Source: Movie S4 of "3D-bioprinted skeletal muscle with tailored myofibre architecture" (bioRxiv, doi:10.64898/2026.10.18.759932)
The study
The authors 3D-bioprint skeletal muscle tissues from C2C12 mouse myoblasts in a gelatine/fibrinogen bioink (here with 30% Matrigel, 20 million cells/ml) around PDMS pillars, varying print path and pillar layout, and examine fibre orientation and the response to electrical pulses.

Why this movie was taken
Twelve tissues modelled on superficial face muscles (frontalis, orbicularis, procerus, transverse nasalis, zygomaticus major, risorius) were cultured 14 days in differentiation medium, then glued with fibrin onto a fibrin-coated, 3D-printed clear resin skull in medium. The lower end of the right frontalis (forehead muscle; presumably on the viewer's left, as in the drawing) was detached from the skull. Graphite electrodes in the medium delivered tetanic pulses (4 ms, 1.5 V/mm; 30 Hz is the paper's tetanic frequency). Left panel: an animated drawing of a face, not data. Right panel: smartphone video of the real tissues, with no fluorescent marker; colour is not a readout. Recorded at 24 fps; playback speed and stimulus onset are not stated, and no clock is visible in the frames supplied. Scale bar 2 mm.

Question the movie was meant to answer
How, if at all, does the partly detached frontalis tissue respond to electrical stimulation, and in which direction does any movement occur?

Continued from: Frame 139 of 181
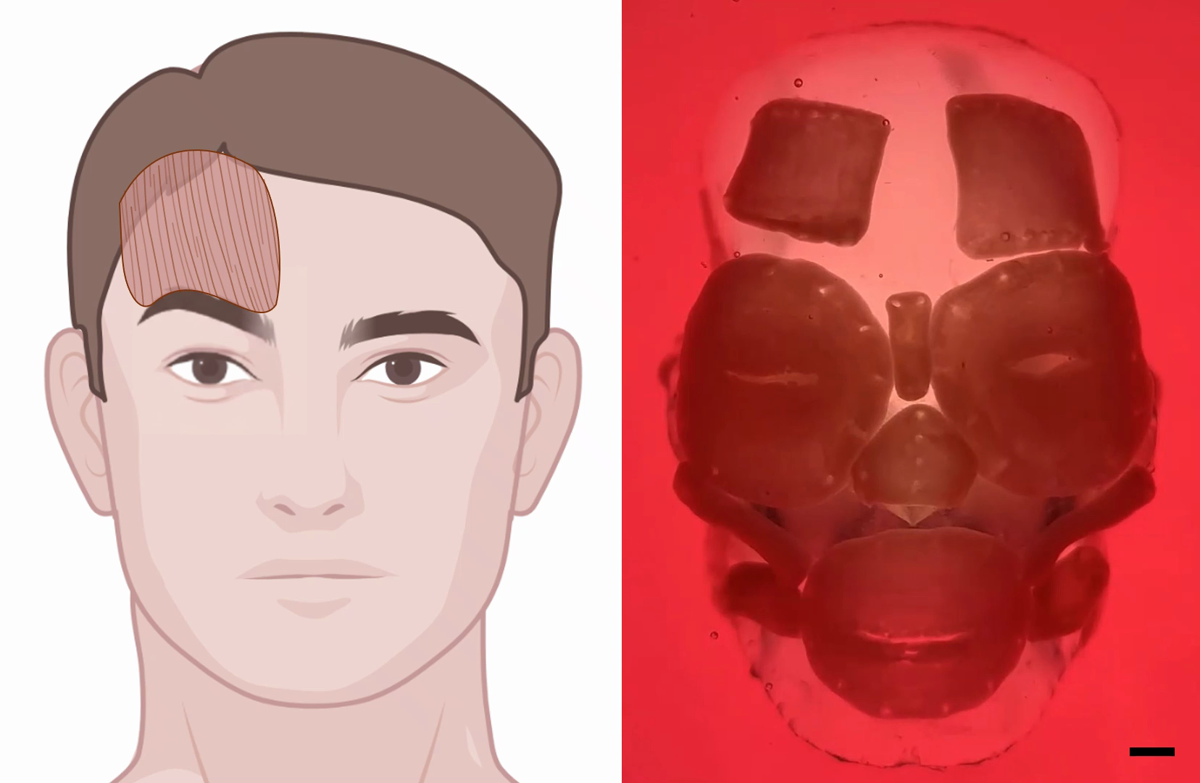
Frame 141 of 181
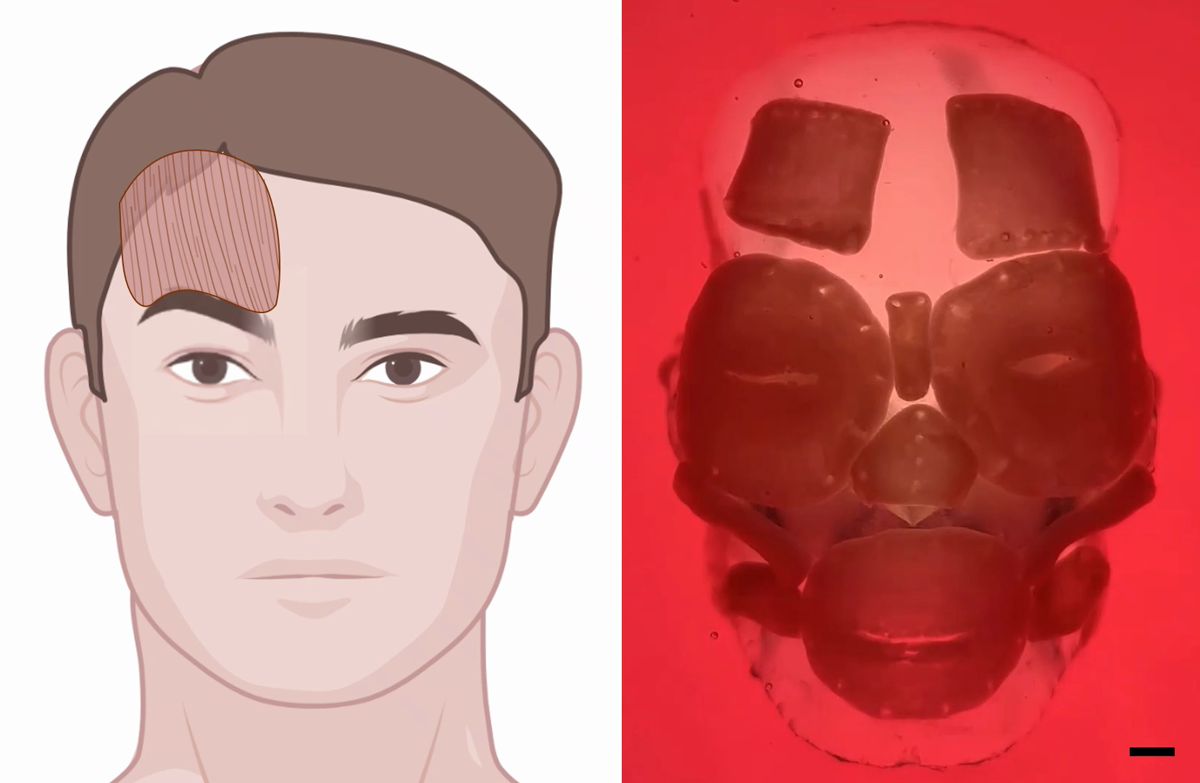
The detached right frontalis keeps relaxing, but its return is slowing. The freed inner corner descends another 0.3 mm in the first frame and only about 0.1 mm in the second, so roughly three-fifths of the peak shortening is now recovered. The outer corner descends about half as far, some 0.2 mm in all, while the scalp border remains fixed.

A fast start followed by a tapering return fits falling active force: calcium is probably being pumped back into the sarcoplasmic reticulum and crossbridges are detaching, while the recoil that re-extends the myotubes weakens as the compressed matrix approaches its resting shape. Viscous drag within the fibrin and Matrigel could slow it as well. The continued descent argues against a one-frame pause in stimulation, and an abrupt glue slip would not readily explain this smooth decay.

The free border still carries a dark band, so some tension or curl probably remains. The glued left frontalis has recovered part of its much smaller shortening, so its relaxation is reduced by the anchors rather than hidden.

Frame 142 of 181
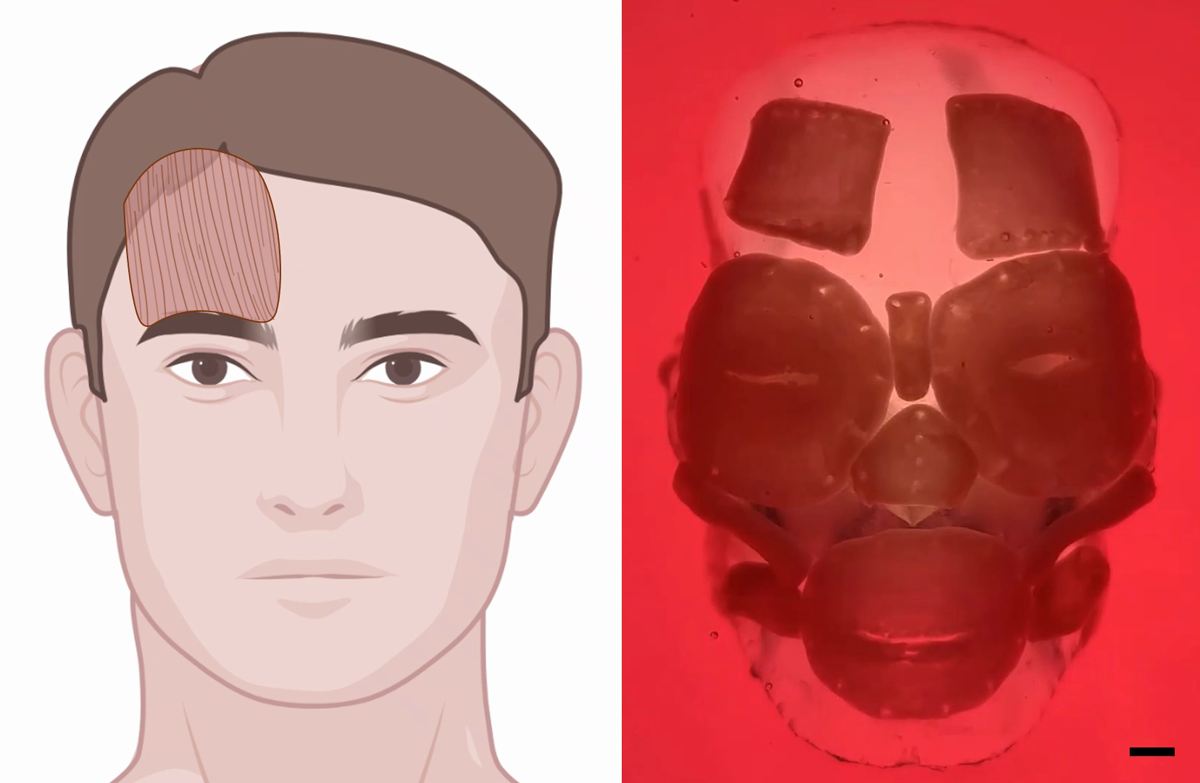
The detached right frontalis has almost paused: its freed border sinks by only a few hundredths of a millimetre, close to the measurement limit, leaving just under two-fifths of its peak shortening. The dark band along the edge is intact and the scalp border is unchanged.

The return was already tapering, so so small a step is plausible: some crossbridges may still be attached, and the recoiling matrix probably has less force left to re-extend the myotubes against viscous drag. This is a genuinely new image of the tissue, not a repeat, so the slowing is real, but one frame, about 0.04 s if real time, cannot show whether relaxation has stalled.

The lowered brow and lengthened muscle in the drawing are animation, so they do not show that the tissue has relaxed fully. The tissue itself remains only partly re-extended.

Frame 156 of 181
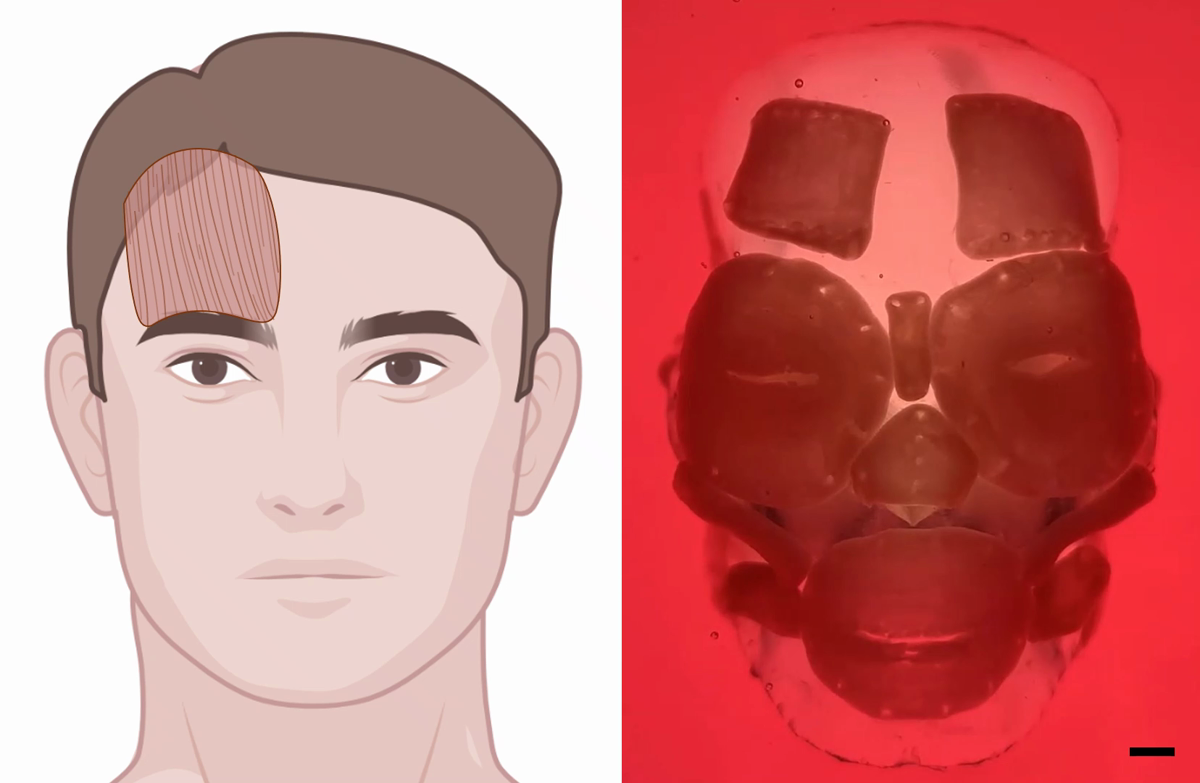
The detached right frontalis is still lengthening, but now only as a slow creep. Its freed inner corner sinks about 0.2 mm over these 14 frames (about 0.6 s if real time), most of it in the first half, a small fraction of the speed at first release. Roughly three-quarters of the peak shortening is now recovered; the outer corner descends about 0.1 mm and the scalp border stays fixed. The near-pause at frame 142 was therefore not the end of relaxation.

This fast-then-slow return suggests two processes. The early drop probably followed calcium removal and crossbridge detachment, whereas the later creep is more likely viscoelastic recovery of compressed fibrin and Matrigel, with friction against the skull or slow loss of residual myosin tension as alternatives. With its lower end unglued, the sheet has no anchor or opposing muscle to stretch it, so it must rely on its own recoil. The dark free border is fading and its holes are showing again, as expected if the edge is thinning or uncurling, but it remains darker than at rest, so an incompletely reversed curl may account for some of the remaining shortening.

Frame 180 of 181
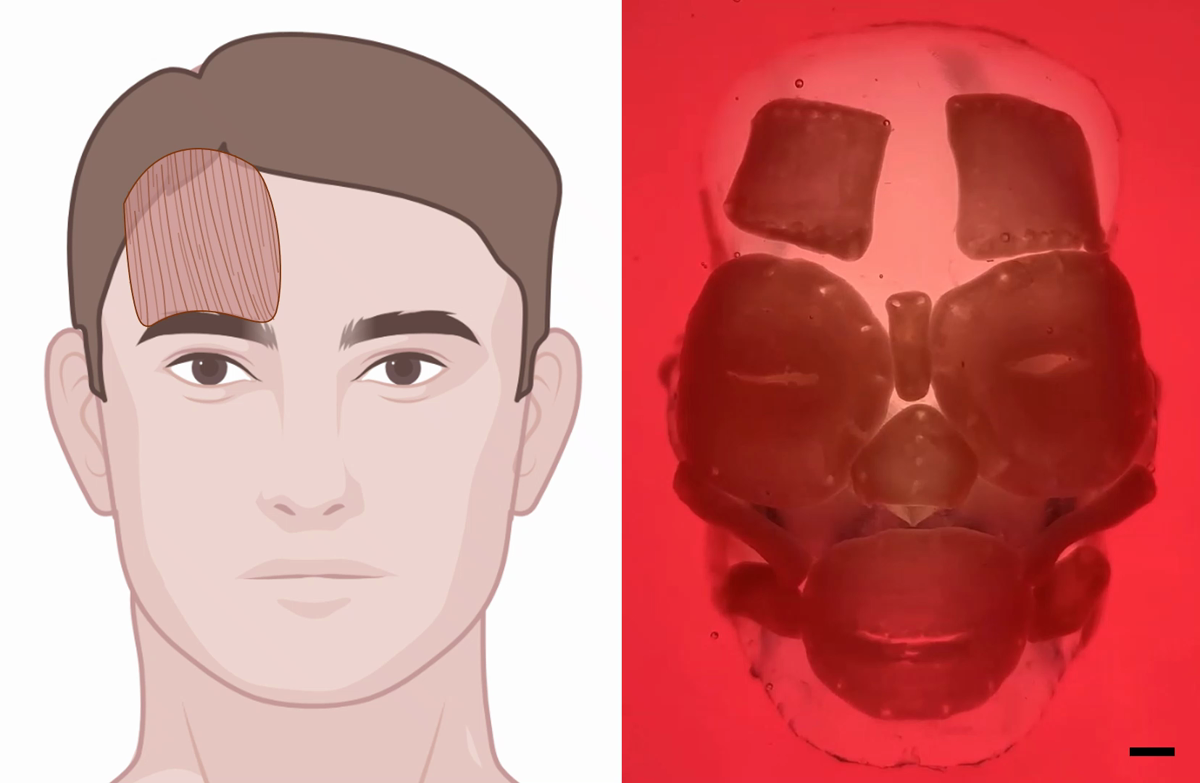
The detached right frontalis comes nearly to a stop while still short of its starting length, but the movie does not show that it settled there. In the few live frames at the start of this interval its freed inner corner sinks by less than 0.05 mm, about as much as the surrounding view drifts. After that the video holds one image to the end of the interval, so the remaining stillness says nothing about the tissue.

About a quarter of the peak shortening remains, roughly 0.45 mm, and the free border is still darker than at rest. The matrix recoil may have become too weak to overcome friction, edge curl or resting cell tension, with no antagonist to stretch the sheet. Weak adhesion to the skull may instead have held it extended before stimulation and broken during the pull. Slow viscoelastic recovery or fading myosin tension also remains possible, because a creep this slow could continue beyond the live frames. The glued left frontalis also seems slightly shorter than at the start, which would favour a cause within the tissue over one at the free edge alone, though that difference is near the measurement limit.

No second contraction appears, so repeatability is untested. The tissue has shown one brow-to-scalp contraction, a hold consistent with tetanus, and incomplete relaxation; without a stimulus marker, its timing relative to the pulses remains inferred.

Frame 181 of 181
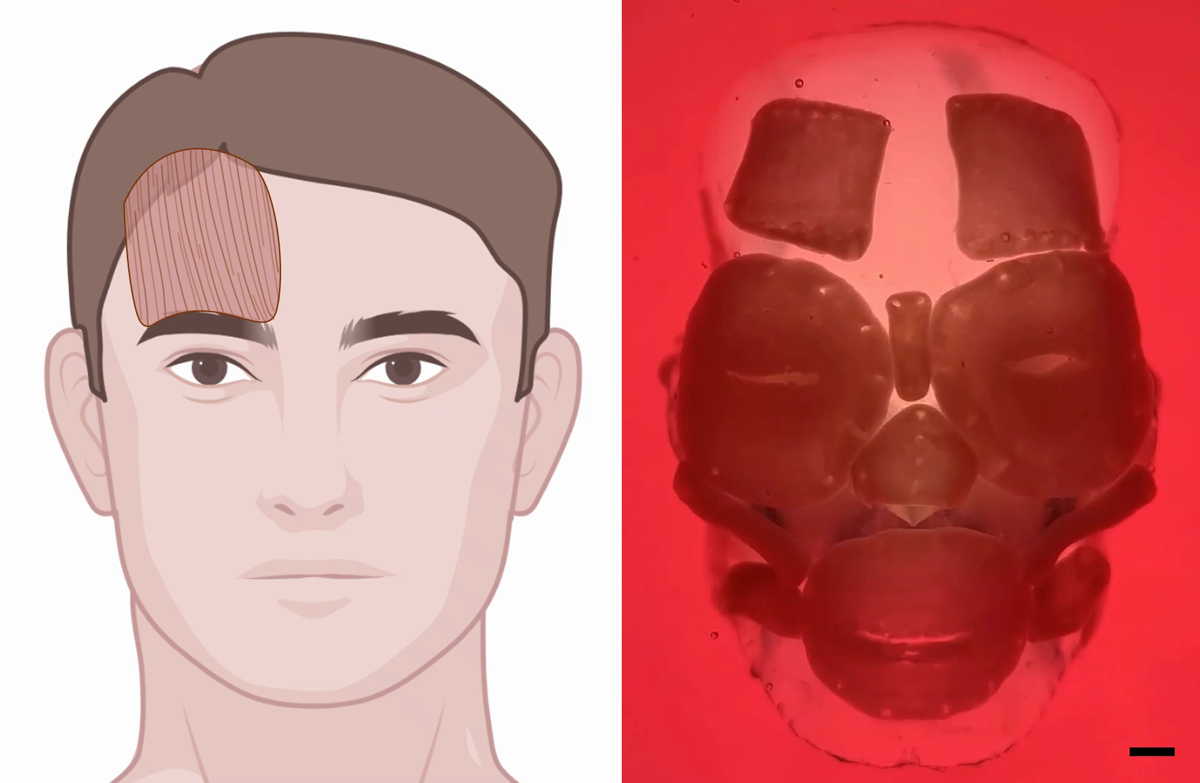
The detached right frontalis shows nothing new in this last frame, because the closing image is a continuation of the held one. Its freed border remains short of its starting position by about a quarter of its peak contraction, with a darker edge, and the tissues glued at both ends look the same. This adds no evidence that the myotubes have come to rest; active force has probably fallen greatly, judging from the earlier return, but residual tension cannot be excluded.

The movie therefore ends before showing whether the sheet would eventually regain its starting length, or whether a second pulse train would start from this shorter one. A repeat contraction that returned to this same length would favour a lasting change during the first pull, such as broken adhesion to the skull, over slow unfinished recovery.

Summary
The printed frontalis works like simple skeletal muscle: fused C2C12 myotubes shorten between a glued scalp end and a freed brow end. Without nerves, pulses would have to excite myotube membranes directly; calcium release would then let myosin pull on actin. These steps are known muscle physiology and are not visible here.

The tissue video starts at frame 72, after a title, and is a held image at its start (to about frame 99) and end (from about frame 164). In the live part, assuming real-time playback at 24 fps, the detached right frontalis went from its starting length to most of its peak within four frames (0.17 s), then eased to a peak about 0.5 s after onset: about 2 mm, or nearly 30% of its inner side. It stayed near this plateau for about 1 s while sagging slowly by about 0.25 mm, then dropped to about three-fifths recovered within roughly 0.2 s. This fits summed calcium release followed by reuptake and crossbridge detachment. Slow creep, probably matrix recoil, brought recovery to about three-quarters. The glued left frontalis shortened by only about 3% in step, because its anchors turn most contraction into tension.

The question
The detached frontalis shortened toward its glued scalp end, lifting its free brow end as a forehead muscle raises a brow. The movie answers direction clearly: starting length to frame 104, upward movement at 105–113, the plateau at 113–136, and return from 137. The fixed scalp border and nearly stationary bubbles argue against drift or flow.

It answers the electrical response only partly. Abrupt onset, a plateau longer than the 1 Hz twitches filmed in the same study, and sharp release fit a tetanic train, and the simultaneous pull in glued tissues fits a field-wide stimulus. But no pulse marker or unstimulated control ties the movement to pulses, and only one contraction was filmed. Playback speed is unverified: images repeat about every fifth frame, so a 30 fps camera would mean the video is slowed about 1.6-fold and the plateau lasted nearer 0.6 s. Neither force nor calcium was measured, and the brow in the drawing is animation.

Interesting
The sheet was still about a quarter of its peak shortening away from its starting length in the last live frames (compare frames 72 and 163). This could reflect unfinished viscoelastic recovery, residual tension, broken skull adhesion, friction or edge curl. The deficit is fairly certain; whether it was permanent, and its cause, are unknown because the video then freezes. Repeated trains, longer live recording and a low-friction support would separate these.

The inner corner rose more than the outer after the first step, and the free border darkened as it rose and lightened as it returned. Force may be uneven, or the edge may curl, exaggerating myotube shortening. The asymmetry is clear, curling only probable. Side-view imaging, tracked beads and myosin staining would test it.

The glued tissues also contract. Both borders of the left frontalis draw inward by about 0.1 mm from frame 105, the upper end of the procerus follows, and both start back at the release; the companion movie with every tissue anchored shows similar small inward pulls. The movement is small but well above the resting noise, so confidence is fairly high that these tissues pull against slightly yielding glue. A myosin inhibitor such as blebbistatin should abolish it, and tetrodotoxin, which blocked pulse-driven contraction in another bioprinted muscle [PMC8516940], would test excitation through the membrane.

